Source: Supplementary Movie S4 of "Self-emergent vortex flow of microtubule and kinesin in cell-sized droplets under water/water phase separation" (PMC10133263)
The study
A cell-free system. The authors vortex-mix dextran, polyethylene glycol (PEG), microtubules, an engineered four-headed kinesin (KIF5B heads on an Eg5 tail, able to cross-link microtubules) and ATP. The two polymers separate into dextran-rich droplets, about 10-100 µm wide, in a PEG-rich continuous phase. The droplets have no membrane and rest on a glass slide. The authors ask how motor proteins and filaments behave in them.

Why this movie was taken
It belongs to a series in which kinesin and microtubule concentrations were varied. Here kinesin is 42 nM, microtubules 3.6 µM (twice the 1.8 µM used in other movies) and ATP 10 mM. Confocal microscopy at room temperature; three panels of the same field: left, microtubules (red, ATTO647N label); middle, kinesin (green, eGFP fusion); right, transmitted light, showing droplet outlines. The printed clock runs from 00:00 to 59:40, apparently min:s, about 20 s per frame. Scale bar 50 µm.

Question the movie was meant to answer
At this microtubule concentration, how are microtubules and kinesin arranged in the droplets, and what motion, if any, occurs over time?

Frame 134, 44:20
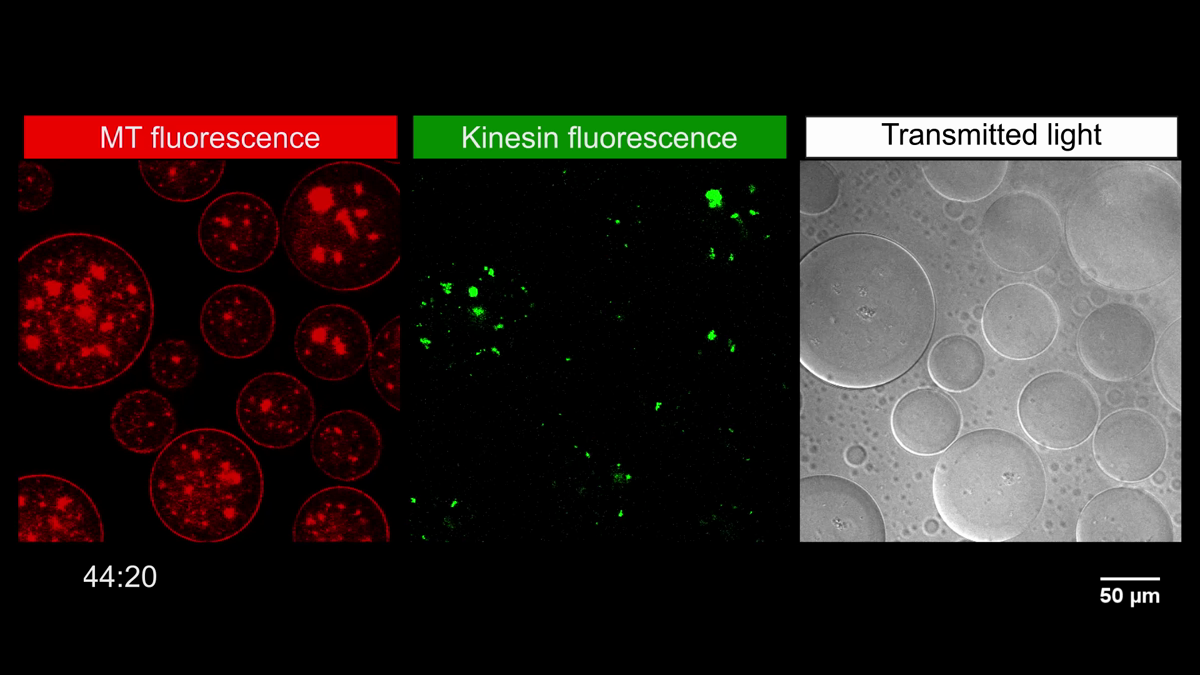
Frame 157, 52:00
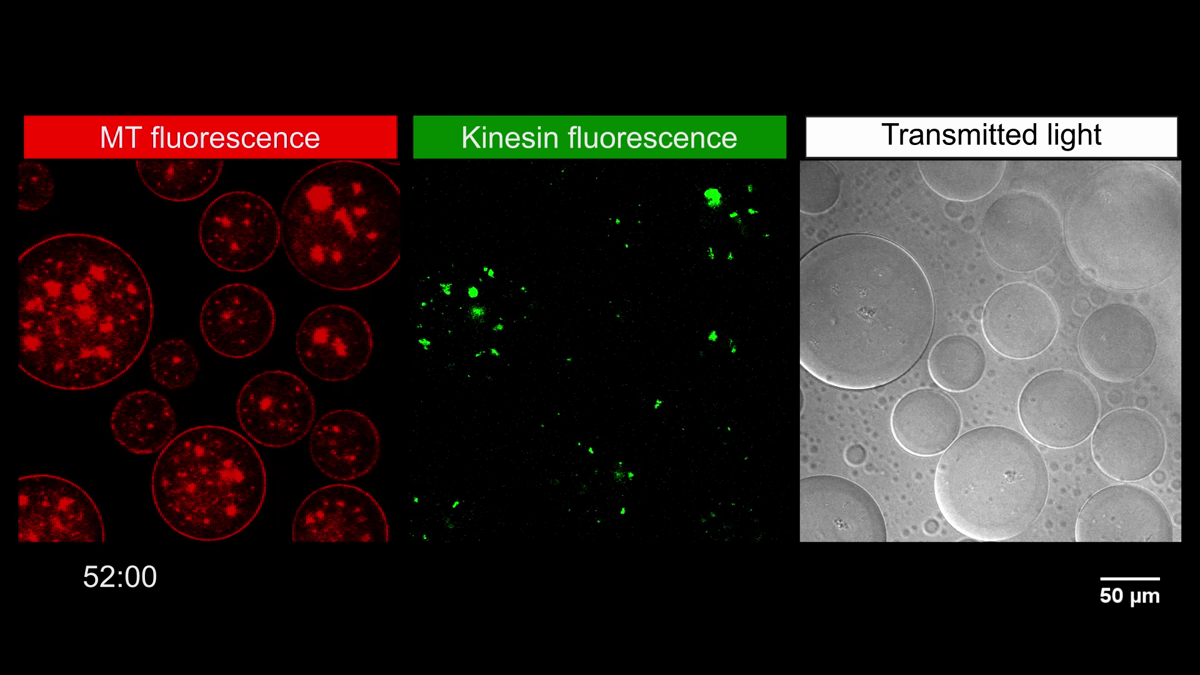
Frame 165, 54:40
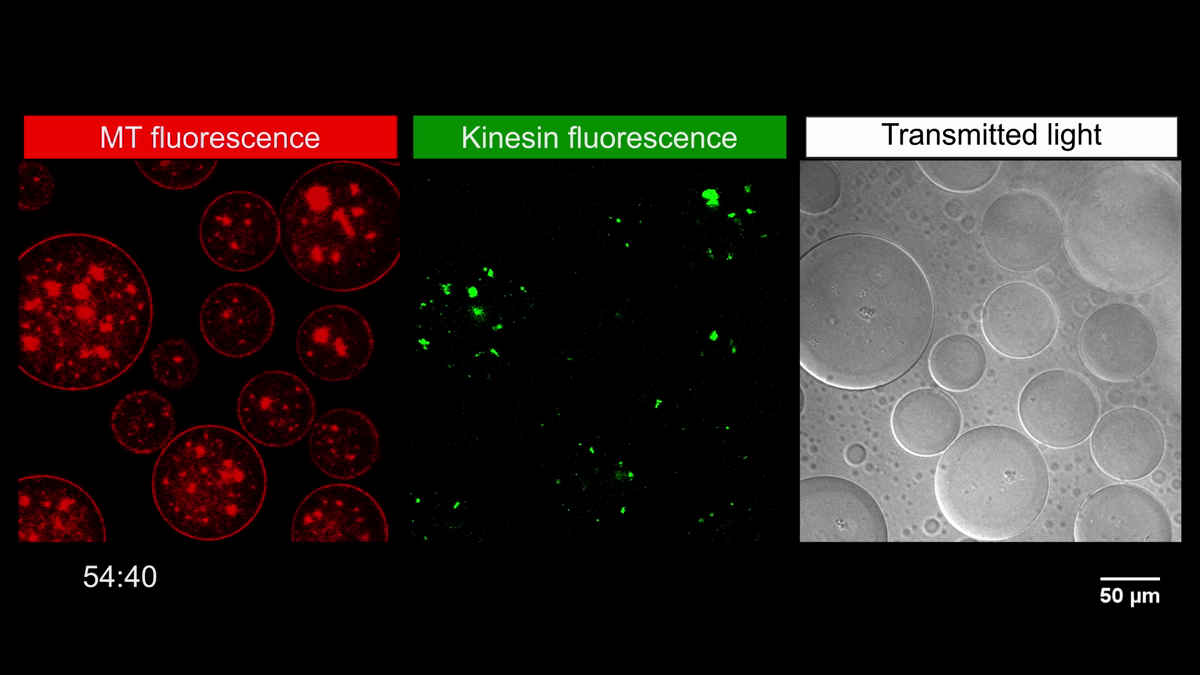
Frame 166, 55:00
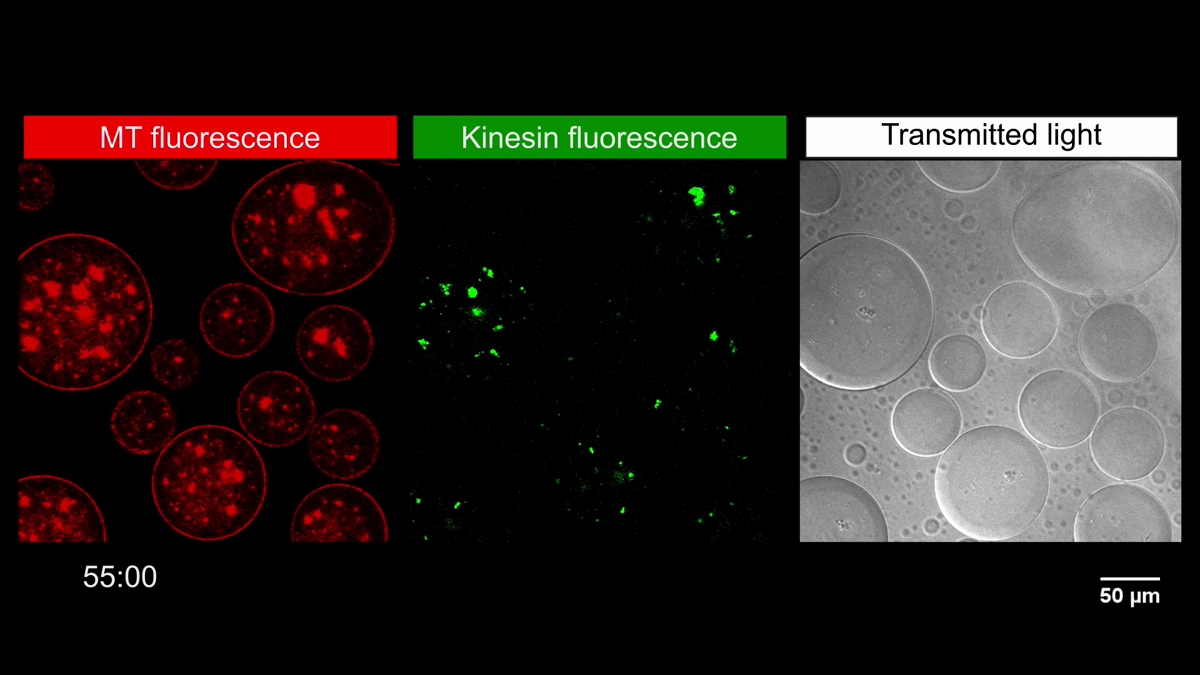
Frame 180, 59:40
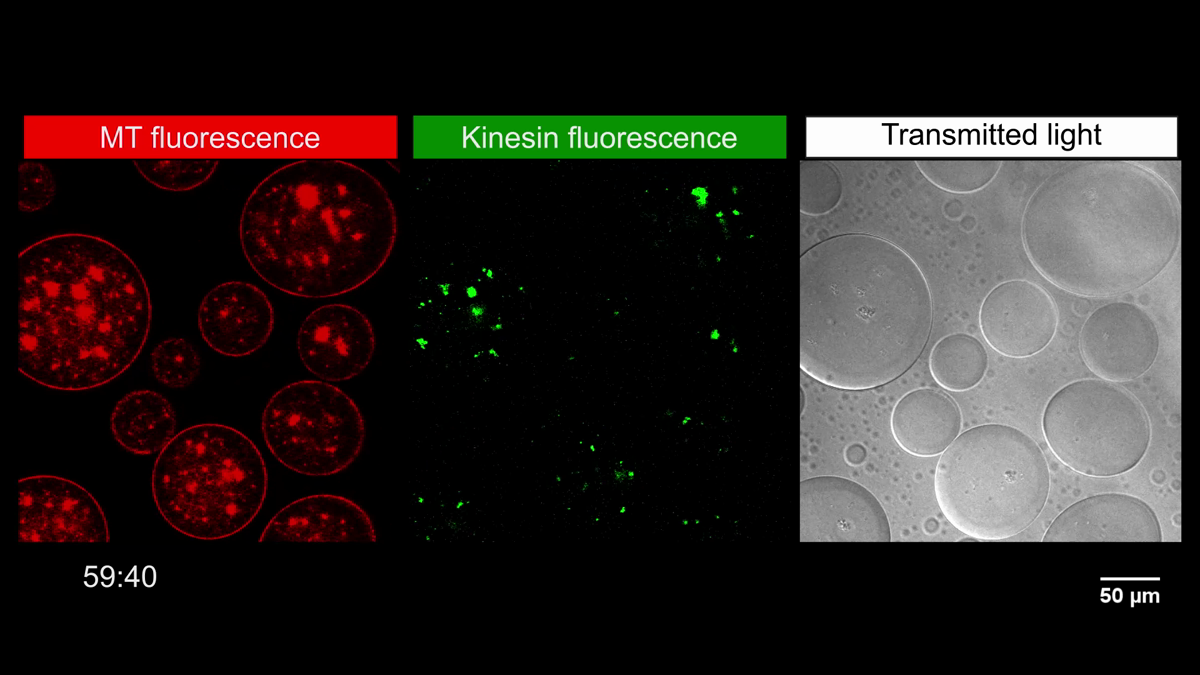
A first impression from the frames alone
Rounding after fusion slows strongly with age. In the first minutes, fused droplets of similar or larger size are round or nearly round within one or two 20 s frames; for example the left-edge droplet is about 125 µm tall and nearly round at 02:00. The fusion near 11:40 is still oval in one frame and rounder by 13:20. The late ones do not finish: the 55:00 droplet starts at about 136 by 112 µm, shortens only about 5 µm, mostly by 56:20, and is still oval at 59:40. The 58:40 droplet goes from about 91 by 79 to about 89 by 80 µm. A surface-tension-driven Newtonian drop should relax steadily to a circle, so a fast partial relaxation followed by a stall suggests a yield-like resistance. Inference: the microtubule layer at the dextran-PEG interface may have become dense enough to jam when fusion shrinks the interface. Pinning of the droplet edge on the glass as it wets is the main alternative.

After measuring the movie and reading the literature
Older droplets stay oval after they merge
In one movie of microtubule-filled droplets, all four well-seen mergers after 8 minutes left a droplet that was still measurably oval 20 seconds or more later, while both of the first-two-and-a-half-minute mergers that could be followed to an end became round within 20 seconds; the cause is untested.

Two liquid droplets that merge should round up under surface tension. I asked whether droplets loaded with microtubules and a crosslinking kinesin do so equally well throughout the hour. The tests that would give the cause (same-age droplets without microtubules, passivated glass, z-stacks) do not exist in these data.

Seen: ellipse fits to the microtubule rim show that all 4 of 4 fitted mergers after 8 minutes were still oval 20 s later, at aspect ratios of 1.05, 1.07, 1.17 and 1.12, whereas unfused droplets give about 1.005-1.02. Of 5 early mergers, only 2 were not overtaken by another merger, and both were round within one 20 s frame. A result that points the other way is the 01:20 product, cut by the panel edge and still 1.04 after 20 s. The early-late contrast is therefore 2 against 4 events in one field. It begins by 8-12 minutes, earlier than the first reader thought, and I cannot show a graded trend after that. Size alone does not explain it: a 135 µm early droplet became round and a 71 µm one at 11:40 did not.

The 'stall' is better called creep. Decay is quick at first (about 30-60 s) and then very slow in both mergers that could be fitted, and the 11:40 droplet is almost round 45 minutes later. In the red channel the long axis keeps the direction of the parents' line in 4 of 4; transmitted light agrees for the two late mergers but not for the two middle ones. Outline area exceeds the volume-conserving value by about 10% in 3 of 3 later mergers and by no more than 2% in 3 of 3 early estimates, assuming one shared shape.

Untested: what holds them. Hard pinning of the outline is excluded, since edges retreat 22-28 µm within a frame, but contact-line friction on glass is not, and the droplets sit on glass. A soft microtubule scaffold is supported by near-rigid motion of interior aggregates, a brighter rim after one merger and interface enrichment in the authors' plot. Rim brightness does not rise steadily with age, so a jammed rim is not shown. I put scaffold at 45% and glass at 42%.

The other three movies contain no comparable merger. Fig. 4, which shows this experiment, and the other parts of the paper examined do not report the effect. Arrested coalescence is well known, and ageing microtubule-crosslinker condensates show incomplete merging; only the setting is new.

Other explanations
1. Glass wetting and contact-line friction, about 42%, nearly as likely. For: droplets rest on glass with a broad contact patch (Fig. S2); no coating is mentioned in the Methods passage read; an enlarged outline, partial recoil and creep all fit; wetting of untreated glass is reported to prevent fusion tests in another system (PMC10367440). Against: outer edges retreat about 28 µm (55:00) and 22 µm (58:40) within one 20 s frame, which excludes hard pinning of the outline but not hysteresis. The footprint itself is not seen.
2. Falling interfacial tension, drying or neighbours, about 6%. For: ultralow tension is stated by the paper; a droplet touches the 11:40 one late. Against: unfused droplets stay round; neighbours do not explain a fusion-aligned axis.
3. Higher Newtonian viscosity only, about 4%. Against: two-rate decay.
4. Measurement or plane artefact, about 3%. For: single confocal plane, mild focus drift, disagreement of the channels about axis and creep for 08:20 and 11:40. Against: round controls in the same frames; both channels show the 55:00 and 58:40 ovals.

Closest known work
Nearest, PMC10367440 (passages opened): condensates of a microtubule-crosslinking protein fuse quickly, gel over hours, show incomplete merging at 37 C, and wetting of untreated glass inhibits fusion experiments. Same: liquid-to-gel change and incomplete merging with microtubule crosslinkers. Left as new: dextran droplets loaded with kinesin-crosslinked filaments, change within about 10 min, partial rounding with creep.
PMC12636018 (passages opened): particle-filled drops stop short of a sphere because of internal or interfacial solidity; polymer/silica.
PMC5474033 (passages opened): an elastic protein film arrests coalescence; notes rigid filaments, including actin, as internal elasticity; oil/water.
PMC5062572 (passages opened): nanofibrils at the dextran/PEG interface prevent coalescence; no slow rounding in the passages read.
PMC8514506 (passages opened): viscoelastic relaxation governs condensate fusion; cites slowing with ageing.
PMC11736840 and PMC13490374 (search abstracts only): particle jamming gives nonspherical drops; active bacterial droplets change shape.
No search hit reported this in microtubule/kinesin dextran droplets.

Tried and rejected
RANSAC fits printed nothing and were replaced. First-pass fits that locked onto touching neighbours were redone with tighter windows. The lower-edge fusion fit is unusable. The flattening ratio of the 08:20 merger (1.18) is set aside because its small parent was out of focus; it points the same way. Hard pinning of the outline was rejected from edge retreat. A true yield stall is not supported because of later creep. My first draft called the 02:00 merger round after one frame; that frame contains a further merger (02:20), so it is no longer counted. S1-S3 were searched for comparable mergers.

